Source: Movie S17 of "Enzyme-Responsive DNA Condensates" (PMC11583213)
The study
The authors build cell-free, membrane-less droplets from four-armed DNA nanostars carrying anchor strands, load the anchors with fluorescent nucleic-acid strands that are substrates for particular enzymes, and film what happens when enzymes are added. No living cells are present.

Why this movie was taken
Condensates were prepared with two substrates in concentric regions, then exposed to both RNase H (acts on RNA paired with DNA; 25 U/mL) and UDG (acts on uracil in DNA; 150 U/mL). Cyan is the 25 nt uracil-DNA strand (Atto 488), the UDG substrate, placed in the core; magenta is the 40 nt RNA strand (Atto 647), the RNase H substrate, placed in the outer shell. Excess stopper strand had been added to capture unbound substrate. Epifluorescence, 30 °C. Panels, left to right, appear to be bright-field, cyan, magenta, the two colours merged, and the merge over bright-field. The printed clock runs from 0 to 201 min. Scale bar 10 µm.

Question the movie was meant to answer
With both enzymes present, how does each substrate signal behave over time and in which region, and does the condensate itself change?

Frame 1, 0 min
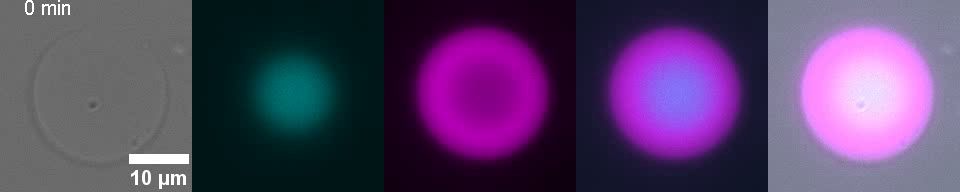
The condensate is a cell-free droplet of four-armed DNA nanostars, held together by many weak, reversible bonds between arms, so it has a boundary but no membrane and enzymes can in principle diffuse in from the surrounding solution. Its anchor strands hold two substrates by base pairing. In the core sits the uracil-DNA strand; UDG cuts out uracil bases, leaving abasic sites that weaken the duplex until the strand can fall off. In the shell sits the RNA strand, which RNase H cuts where it is paired with DNA, so short labelled fragments can escape. The scaffold presumably lacks both targets and should survive. The experiment asks whether each enzyme clears its own region, and at what pace, when both work in the same droplet.

At the start both regions are loaded and distinct. The uracil-DNA fills a central zone roughly 13 µm wide, inside a round droplet of about 22 µm, and the RNA is strongest in the ring around it, reaching the droplet edge. RNA signal dips in the core without vanishing, probably because epifluorescence collects light from shell above and below, though some RNA in the core cannot be excluded. Bright-field shows a smooth, intact outline, and little of either label lies outside it.

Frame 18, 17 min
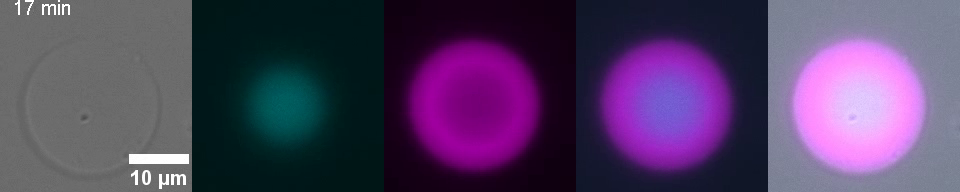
Both substrates are beginning to leave, but not together: the core's uracil-DNA starts to fade at once, while the shell's RNA holds steady for about 5 minutes and only then declines. By 17 min the core has lost a little over a fifth of its signal and the shell about an eighth, so the inner region leads at first, even though UDG has to cross the shell to reach it. A lag is what one would expect if each 40 nt RNA needs several cuts before its labelled piece unpairs, or if RNase H takes time to build up inside the droplet; the movie cannot tell these apart.

Photobleaching should begin with the first exposure, so it does not explain the RNA lag. In a companion movie of a similarly loaded droplet in which neither substrate was cleared, both labels lost only about 5% in an hour of one-minute frames, so bleaching is probably a minor part here too, if the illumination was alike.

The RNA fades by the same fraction at every depth of the shell, with no cleared rim advancing inward. If RNase H is responsible, it probably spreads through the shell faster than it cuts. The uracil-DNA keeps its central zone, so its remaining strands appear to stay anchored. The nanostar network shows no response: the droplet drifts by about 2.5 µm, carrying a small dark inclusion with it, and remains round and about 22 µm wide.

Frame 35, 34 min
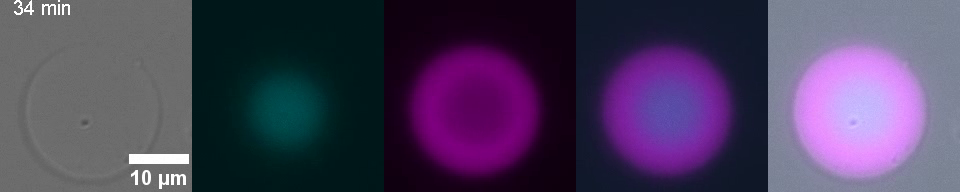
The condensate keeps losing both substrates, and the shell's RNA loss is gathering pace until it matches the core's. Each region gives up a little under a quarter of its remaining signal in these 17 minutes; for the uracil-DNA that is the same fraction as before, while for the RNA it is clearly more. The RNA dims by the same fraction in the ring and in the weaker signal over the core, so the ring keeps its shape and outer edge. This continues to favour RNase H cutting throughout the shell, limited by the reaction rather than by entry, over an eroding front.

The uracil-DNA also fades in place: its zone neither shrinks from its border nor spreads into the shell. If UDG is responsible, it has probably crossed the shell and is acting across the core, while strands that still pair stay anchored. Released pieces would then leave without accumulating, since no halo of either label builds up around the droplet.

Uniform fading is also what bleaching would give, but bleaching at a fixed exposure should take a constant fraction per frame, and the RNA's fractional loss is rising.

The nanostar network stays round and about 22 µm wide, so substrate loss is not visibly weakening the scaffold.

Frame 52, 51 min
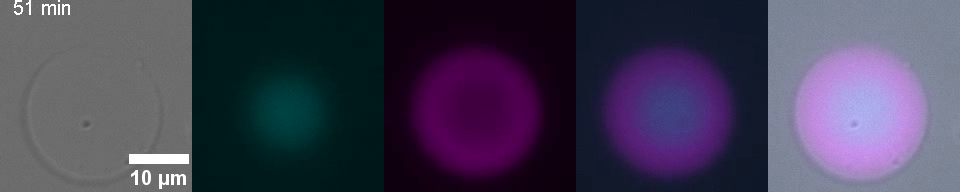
The shell is now losing its RNA faster than the core is losing its uracil-DNA, and it has caught up: both regions stand at a little over two-fifths of their starting signal. RNA falls by about 36% over these 17 minutes, faster than in either earlier interval, while the uracil-DNA loses about a quarter, much the same fraction as before. The two time courses therefore differ in kind. The RNA's lag and acceleration would suit a process needing several cuts before a short labelled fragment unpairs at 30 °C, or RNase H building up in the shell. The uracil-DNA's constant fractional loss looks like one rate-limiting step per strand and gives no sign that many bases must be removed before it lets go, although UDG leaves the DNA backbone whole.

The speeding-up of the RNA loss makes bleaching alone a poor explanation for that label.

The RNA ring keeps its width and outer edge as it fades, still without an inward-moving front, and the uracil-DNA stays confined to the core. The nanostar scaffold remains round and about 22 µm across, showing that it tolerates the substrate loss so far.

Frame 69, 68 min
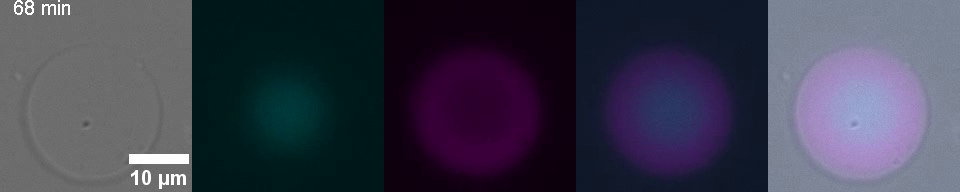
The shell keeps shedding its RNA quickly, losing nearly 40% of its remaining signal, while the core's uracil-DNA falls by about a fifth. The shell is now the emptier region, with about a quarter of its starting RNA signal left against about a third of the uracil-DNA. A similar fractional loss of RNA in two successive intervals is what one would expect if RNase H, past its slow start, cuts a shrinking pool at a nearly constant rate per strand. Display brightness is only an approximate measure of amount, but bleaching would not give the slow start that preceded this.

The weak RNA signal over the core falls along with the ring, so the dark centre persists. This fits loss throughout the shell and gives no sign that RNA is moving inward. The uracil-DNA keeps its central position and diffuse border, so any strands freed by UDG are not visibly building up in the shell. They probably escape and dilute, with the stopper strand limiting rebinding.

The nanostar network still holds a round droplet about 22 µm wide. Its cohesion therefore does not visibly depend on the substrate it carries, as expected if the arm-to-arm bonds are not enzyme targets.

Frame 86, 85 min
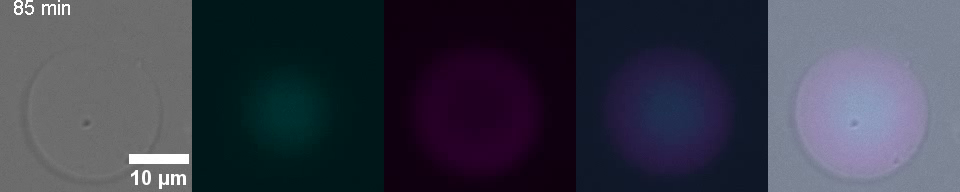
The shell is approaching depletion of its RNA while the core still holds about a quarter of its uracil-DNA signal. RNA falls smoothly through the interval by about 42% of what was left, its fastest fractional loss so far, so RNase H, if responsible, shows no sign of stalling as its substrate runs down. Enzyme supply and product build-up therefore do not appear to be limiting.

The RNA ring is dim, yet it still stands about 30% above the signal over the core, not far below the contrast it began with. Ring and centre are thus fading together, as expected if strands are cut at the same rate at every depth and the survivors stay on their shell anchors rather than moving inward.

The uracil-DNA loses about another quarter of its remaining signal and stays central, the same pace it has kept from the start. Emptying of the shell has neither sped up its loss nor let it spread outward, as expected if the two enzymes work independently and most remaining strands are still paired to core anchors. The nanostar droplet keeps its round outline and its width of about 22 µm.

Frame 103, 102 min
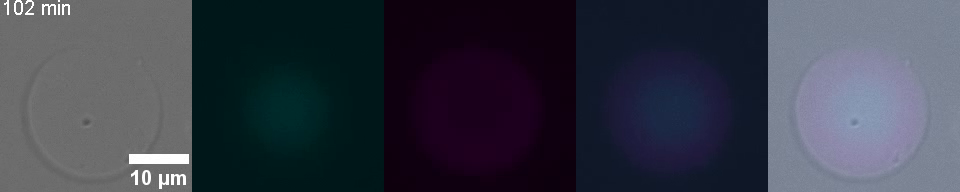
The shell has lost about nine-tenths of its RNA signal, and the fast phase of its loss is easing by the end of the interval. RNA falls by a little under 40% over these 17 minutes, leaving a faint disc that still ends at the droplet edge. A weak ring survives in it, about 20% brighter than the centre, so much of what remains probably still sits on shell anchors, as uncut RNA or fragments that have not unpaired. The contrast between ring and centre is lower than before, which would allow for a small share of label spread evenly through the network, though so near the background this is uncertain.

The core's uracil-DNA loses about a fifth of its remaining signal, more gently than the RNA but at its usual pace, and keeps its central zone and soft border. Its loss continues with little shell RNA left, in keeping with UDG acting independently of RNase H.

The nanostar network shows no swelling, shrinkage or roughening at about 22 µm across, so near-emptying of the shell's substrate has not visibly loosened the scaffold there.

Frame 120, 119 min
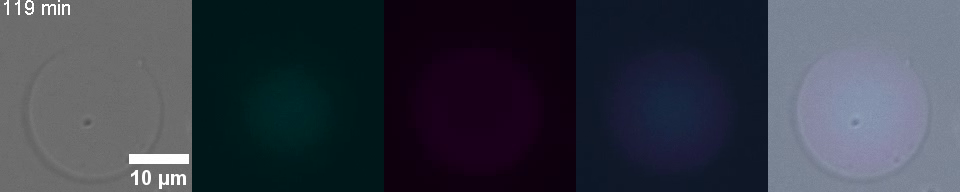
The shell's RNA loss has nearly stopped, with about 8% of the starting signal left, while the core goes on losing uracil-DNA at its earlier pace. The order is therefore reversed: the uracil-DNA drops by about a fifth in these 17 minutes and the residual RNA by about a sixth, after falling by more than a third in each of the four previous intervals. The RNA remains a faint disc ending at the droplet edge, slightly brighter in the ring. Most strands that RNase H can cut have probably been cut already; the remainder may be protected strands or fragments still bound to anchors.

This near-plateau, under the same one-minute frames, also argues that bleaching of the RNA's dye is slow and was not the main cause of the earlier fall.

The uracil-DNA's contrast with the shell weakens because the core dims, not because the shell gains: the faint signal around the core does not rise. This suits UDG releasing strands that leave the droplet, with those still paired holding their place.

The nanostar network is unchanged, round and about 22 µm wide, so the scaffold continues to outlast its cargo.

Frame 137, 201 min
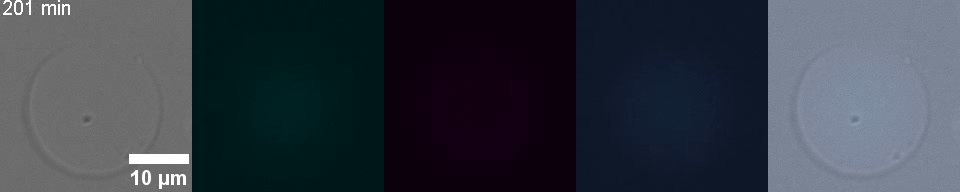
The condensate is nearly emptied of both substrates, and its scaffold survives. Over these 82 minutes the faint RNA residue roughly halves, from about 8% to about 4% of its starting signal, thinning evenly across the droplet. RNase H is probably cutting the last accessible strands, or leftover fragments are slowly unpairing and diffusing away.

The core's uracil-DNA falls by about 40%, to roughly a tenth of its starting signal, and remains a weak central glow. Its loss per minute is now less than half of what it was up to 119 min, so UDG may be losing activity, or the strands left may be harder to release. The border looks softer, but the signal in the shell around it does not rise; the core is sinking toward a constant faint level, which gives no support for uracil-DNA moving outward.

Frames are now recorded every 5 minutes instead of every minute. If each is one exposure, the uracil-DNA loses about 3% per exposure against about 1.5% before, which argues against bleaching as the main cause.

The nanostar network remains round and about 22 µm wide, so its cohesion does not visibly depend on its cargo.

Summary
The condensate is a membrane-less droplet of DNA nanostars whose anchors hold two substrates by base pairing: uracil-DNA in the core and RNA in the shell. RNase H cuts RNA paired with DNA. UDG removes uracils, which weakens pairing until strands can probably unbind. Freed pieces would then diffuse out and be diluted.

At 0 min both regions were loaded, with a core about 13 µm wide in a 22 µm droplet. The uracil-DNA began to fade at once and lost a steady 1.5% or so of its remaining signal per minute until about 120 min. The RNA held for about 5 min, then sped up to about 3% per minute between 50 and 100 min. The core therefore led at first (59% left against 67% of the RNA at 34 min), the two were level near 50 min, and the shell was emptier from then on (26% of RNA and 35% of uracil-DNA left at 68 min; 9% and 20% at 102 min). RNA loss nearly stopped after about 100 min and uracil-DNA loss slowed after 120 min. By 201 min about 4% of the RNA signal and 10% of the uracil-DNA signal remained. The nanostar scaffold stayed round and about 22 µm wide throughout, so its cohesion does not visibly depend on its cargo.

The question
The movie answers the descriptive question clearly. RNA is lost from the shell and uracil-DNA from the core, concurrently and each in place. Uracil-DNA is ahead until about 50 min and RNA after that. Neither moves visibly into the other's region, and the bright-field outline remains intact.

It answers the causal question only partly, because this movie has no control of its own. Companion movies of the study help. In a similarly loaded droplet that cleared neither substrate, both labels lost only about 5% in 60 min. In a droplet that lost only its RNA, matching RNase H alone, the uracil-DNA label was unchanged after 120 min; in one that lost only uracil-DNA, matching UDG alone, the shell stayed loaded. Bleaching and spontaneous unbinding are therefore unlikely to be the main causes, assuming similar illumination. Whether core position or UDG chemistry sets the uracil-DNA's pace remains open.

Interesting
First, the RNA fades by the same fraction at every depth of the shell, without an inward-moving front (17 to 102 min). In the companion droplet that lost only RNA, the signal halved within a few minutes and the outer shell cleared ahead of the centre; its enzyme dose may differ. Slow cutting after even entry would explain the difference. I am fairly confident of the uniformity, less of the cause, since epifluorescence blurs depth. Confocal imaging with labelled RNase H at several doses, with and without UDG, would test whether reaction or entry sets the pace.

Second, the two time courses differ in form: the RNA shows a lag, acceleration and a late residue, while the uracil-DNA decays at a constant fractional rate from the start. RNA may need several cuts before its labelled piece unpairs, or RNase H may build up slowly in the droplet. The shapes are clear, the cause is not. Shorter RNA strands and pre-incubation with inactive RNase H would separate the two.

Third, a small dark inclusion keeps its place within the droplet to about half a micrometre from 0 to 201 min, even while the droplet shifts by about 3 µm in the first 50 min. The network may stay viscous enough to hold it as cargo leaves. If the shift was stage drift, both could instead be resting on the glass. Tracking embedded beads in suspended droplets would test this.

